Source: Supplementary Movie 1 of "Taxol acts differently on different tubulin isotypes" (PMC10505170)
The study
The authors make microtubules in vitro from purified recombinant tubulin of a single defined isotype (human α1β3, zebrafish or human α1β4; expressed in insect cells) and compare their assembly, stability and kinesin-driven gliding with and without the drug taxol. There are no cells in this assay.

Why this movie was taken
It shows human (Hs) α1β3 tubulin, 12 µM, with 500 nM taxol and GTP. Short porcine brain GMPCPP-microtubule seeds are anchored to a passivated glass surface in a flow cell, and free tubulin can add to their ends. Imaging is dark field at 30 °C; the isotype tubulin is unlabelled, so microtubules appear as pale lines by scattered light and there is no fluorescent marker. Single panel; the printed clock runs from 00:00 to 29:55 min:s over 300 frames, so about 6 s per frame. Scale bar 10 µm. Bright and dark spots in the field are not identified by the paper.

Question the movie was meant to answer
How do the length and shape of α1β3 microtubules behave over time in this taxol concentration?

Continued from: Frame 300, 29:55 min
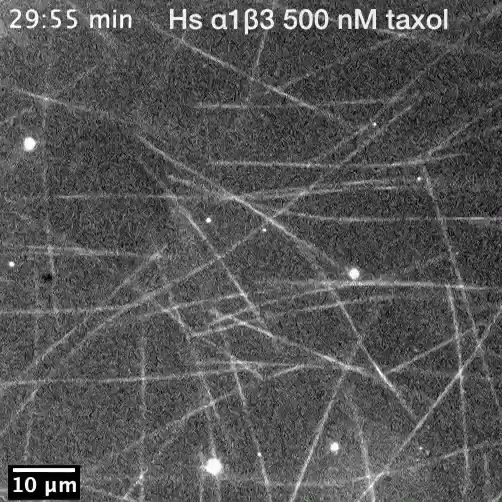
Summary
Anchored GMPCPP seeds template assembly of α1β3 dimers, sparing them nucleation. GTP-dimers add at both ends and later hydrolyse GTP in the lattice; GTP caps and lattice-binding taxol both oppose catastrophe. At 00:00 the microtubules are mostly 4–11 µm long and probably mainly seed: in many polymers that central stretch later stays dimmer than the extensions growing from it. Both ends elongate, often unequally as expected of plus and minus ends. The median rate per end is about 1.1 µm/min in the first two minutes, 0.8 to 05:42, 0.65 to 09:30 and 0.5 to 13:18, then holds near 0.4 to the end, leaving a network of polymers several tens of micrometres long. By 05:42 tips meet neighbours, and they generally grow past. From 13:30 loosely held stretches visibly bow, straighten and swing within seconds, probably by thermal motion. Sudden apparent gains or losses of 5–10 µm mostly fit ends tilting through focus, and several return within seconds. The followed tips show no convincing catastrophe, although a few faint ends could not be judged.

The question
At 500 nM taxol, α1β3 microtubules lengthen for 30 minutes, slowing over the first 13, and remain mostly straight. One upper horizontal polymer measures about 8 µm at 00:00, 20 at 05:42, 33 at 17:31 and 40 at 29:55. Most bends are shallow and reversible within seconds to minutes. One steep microtubule is an exception: it is bowed by 0.6–0.7 µm over 12 µm early on and still by 0.3–0.4 µm late, so it relaxes only partly. I see no widespread coiling, kinking or fixed curvature. The companion recording of zebrafish α1β4 in the same taxol shows sharp kinks in many microtubules by about 10 minutes, so the straightness here is not simply what this dose does to any isotype. The movie answers length and gross shape clearly, but rare catastrophes only partly, because ends leave focus. Whether taxol causes the persistence is not answered without a drug-free control, though undrugged α1A/βIII microtubules do undergo catastrophe in other dark-field work (PMC4933209). Dark field also cannot reveal nanometre-scale lattice changes.

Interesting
1. Growth slows early, then continues at a nearly constant pace without evident catastrophe. In many undrugged systems slower growth makes catastrophe likelier, so lattice stability may be uncoupled from growth here. The dose is only one taxol per 24 total dimers, but taxanes bind unassembled tubulin at least 10,000 times more weakly than microtubules (PMC10049219), so the small polymer fraction could be well occupied. The slowing could reflect dwindling active tubulin, GTP or changing conditions. I am fairly sure of the slowing, unsure of its cause. Replenish tubulin and GTP midway, with and without taxol; then dilute tubulin to test stability without growth.

2. One isolated horizontal polymer's left tip advances about 1.4 µm/min until near 10:00, then stops advancing clearly at a crossing pair of polymers and is not seen beyond them for the remaining 20 minutes, while ends elsewhere gain 5–9 µm. Contact, a lattice defect, or a tip hidden along the crossing lines or out of focus could explain this. Moderate confidence in the halt, low in its cause; compare labelled ends meeting neighbours with free ends.

3. Some polymers at 29:55, such as a long horizontal one at the left edge, are not evident at their full length at 17:31, although a faint stretch is already there. They may have grown in from outside, settled into focus or nucleated spontaneously, which microtubule-stabilising drugs promoted above 400 nM in another assay (PMC8713758). Low confidence; label seeds and run seed-free controls at several taxol concentrations.

